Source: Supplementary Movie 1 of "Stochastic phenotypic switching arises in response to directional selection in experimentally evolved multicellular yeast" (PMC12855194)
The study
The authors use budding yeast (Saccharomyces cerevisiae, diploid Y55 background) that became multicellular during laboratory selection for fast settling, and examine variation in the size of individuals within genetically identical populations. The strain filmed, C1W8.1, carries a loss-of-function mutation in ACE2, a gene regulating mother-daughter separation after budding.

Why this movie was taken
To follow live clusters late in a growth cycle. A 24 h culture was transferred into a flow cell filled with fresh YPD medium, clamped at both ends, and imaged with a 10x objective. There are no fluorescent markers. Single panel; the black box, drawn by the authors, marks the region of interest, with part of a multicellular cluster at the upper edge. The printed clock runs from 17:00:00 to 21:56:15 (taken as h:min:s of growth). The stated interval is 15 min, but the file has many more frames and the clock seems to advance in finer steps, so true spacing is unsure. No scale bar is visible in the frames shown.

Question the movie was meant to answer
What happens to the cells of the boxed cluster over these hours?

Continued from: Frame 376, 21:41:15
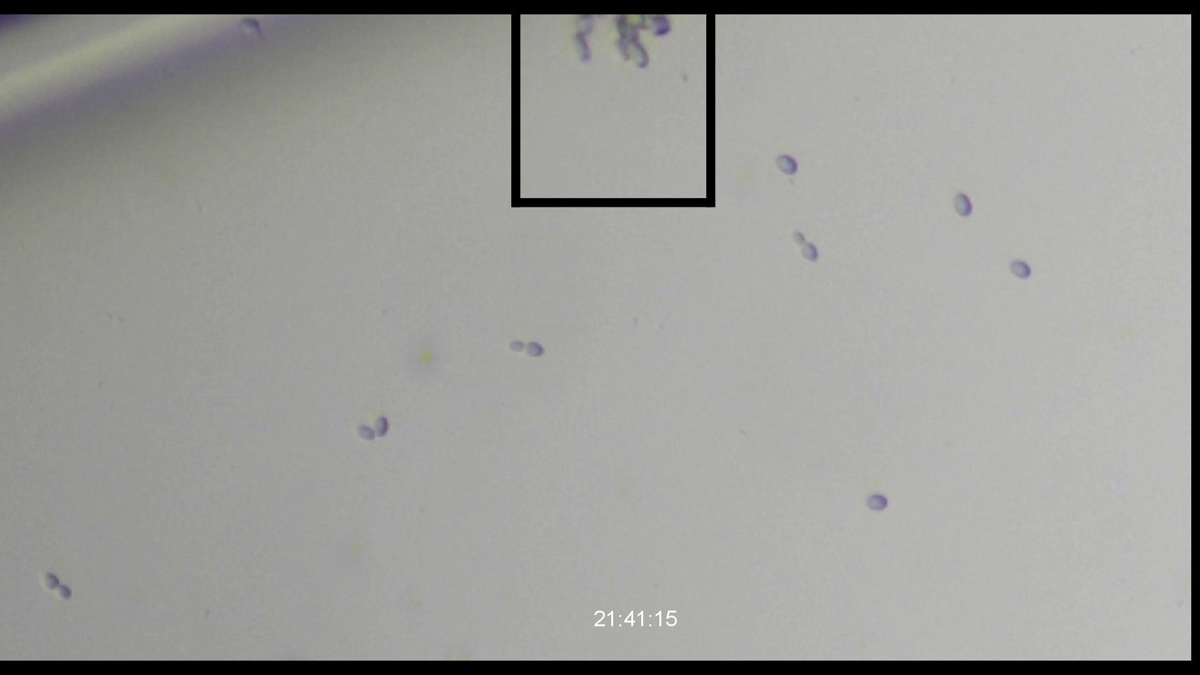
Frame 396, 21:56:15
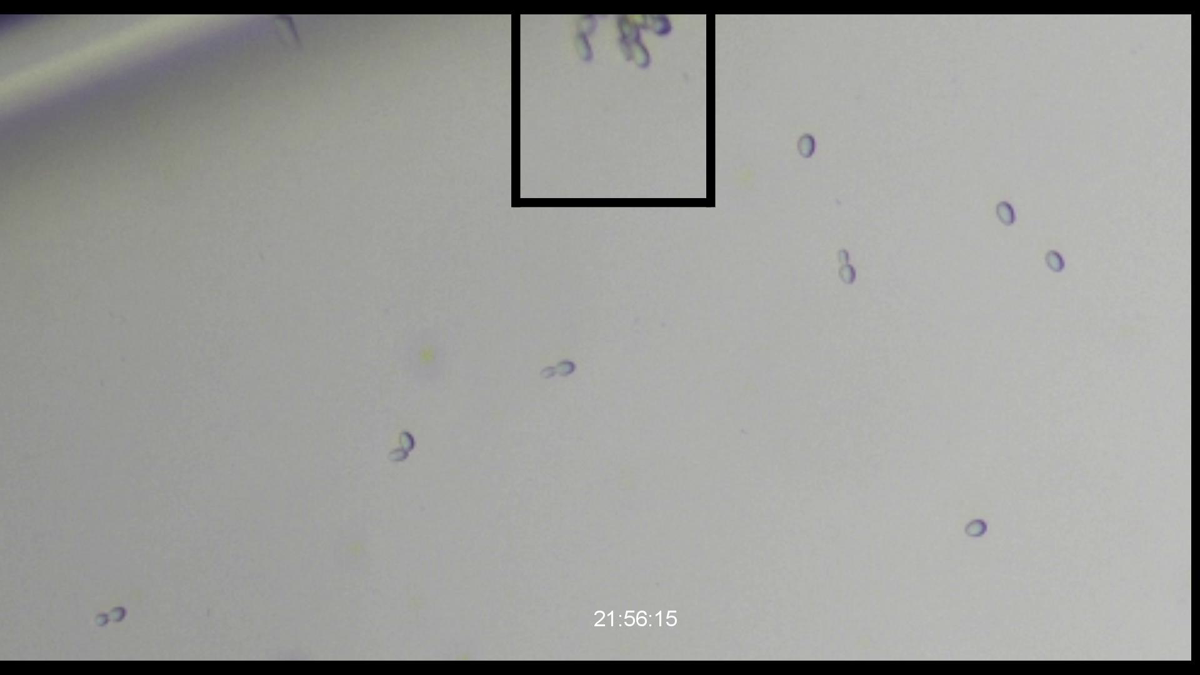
The boxed cluster ends the movie still attached, with its visible chains showing the same tip cells, no new release and no clear bud. The free cells make one real step before 21:43:30 and then hold, giving about three and three-quarter hours if images are 15 min apart. Cell outlines look crisper and slightly larger, but this probably reflects focus, not swelling.

All four small groups turn and stay joined, and the two nearest the box keep a smaller second member with no obvious growth. The two lone cells farthest from the box now drift closer together, so their earlier separation was uneven flow rather than steady dispersal.

Over the whole movie, the cluster visibly loses two single end cells from neighbouring chains, about five image steps apart, without visible growth. Each loss lowers cluster size by one cell while supplying a single-celled individual, which probably contributes to size variation among genetically identical individuals. The movie shows neither why the septal links failed nor whether the freed cells can found new clusters.

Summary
These yeast form clusters because, without working Ace2, daughters do not digest the septum that joins them to their mothers, so each budding adds a cell to a branched family tree. At 17:00 the visible branches of the boxed cluster are intact. Between the images at 18:13:30 and 18:16:30, the end cell of its longest chain comes free, and flow then carries it away. Between 19:47:15 and 19:50:15 the rounded end cell of the short chain beside it disappears, and a single free cell lies just beyond the tips, so a second propagule has been shed. Another lone cell, in the box by 18:35, has no visible gap to match and its source is uncertain. The remaining visible chains stay joined to 21:56, with no clear new bud. A second cluster drifts and tumbles without a branch visibly coming off, then leaves the field by 17:57, though one pair appears in its wake. Small two-cell groups turn repeatedly and stay joined, as expected of persistent septa. The image renews only about every 18 to 19 clock minutes, so the real observation time is probably about three and three-quarter hours if images are 15 min apart.

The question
The boxed cluster sheds two single cells from the ends of neighbouring chains while its other visible cells stay attached. The first loss shows as the change from 17:00 and 18:13:30, with the end cell in place, to 18:16:30, with that cell free and its neighbour now the tip. The second shows as the change from 19:47:15, with the rounded end cell beside the longest branch in place, to 19:50:15, with that cell missing, a fainter cell exposed there, and a free cell nearby. Both free cells then drift out of the box. The losses are five image steps apart, about 75 minutes if images are 15 min apart. The lone cell seen at 18:35 may be a further release from the hidden part, but could have drifted in. No visible attached cell clearly buds. Because most of the cluster lies outside the view and both breaks fell between images, the full shedding rate and its cause remain unknown.

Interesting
First, both breaks removed exactly one end cell. Earlier work on snowflake yeast found that clusters release multicellular pieces when tension among crowded cells exceeds the strength of a connection (PMC4309424); a break at the last link instead gives a single cell. The first cell had open space around it, so crowding seems unlikely there; the second lay against a neighbouring branch, so contact stress is possible. Ageing wall, Ace2-independent hydrolases or drag could also act. I am confident of both sites but have low confidence in the mechanism. Calcofluor staining of septa, controlled flow and deletion of candidate hydrolases would help.

Second, neither the attached cells nor the lone cells show a clear new bud, even where lone cells have open space. Spent nutrients are one explanation: in another film of this strain the remaining large cluster's outline stayed about the same from roughly 15 to 18 h. But in that film tiny groups stopped enlarging within about the first two hours while a cluster beside them grew about fivefold in outline between 2 and 8 h, so small size or cell state may also matter. I am moderately sure of the absence of budding here, but not of its cause. Perfusing fresh YPD while tracking freed cells at higher magnification would separate the two.

Third, the two groups nearest the box keep a smaller member through many turns (20:09 to 21:56) without obvious growth, their overall lengths staying nearly constant. These could be small daughters or stalled buds. I am moderately sure of the unequal sizes. Septum and nuclear markers would separate the two readings, and fresh medium would show whether these groups can found new clusters.

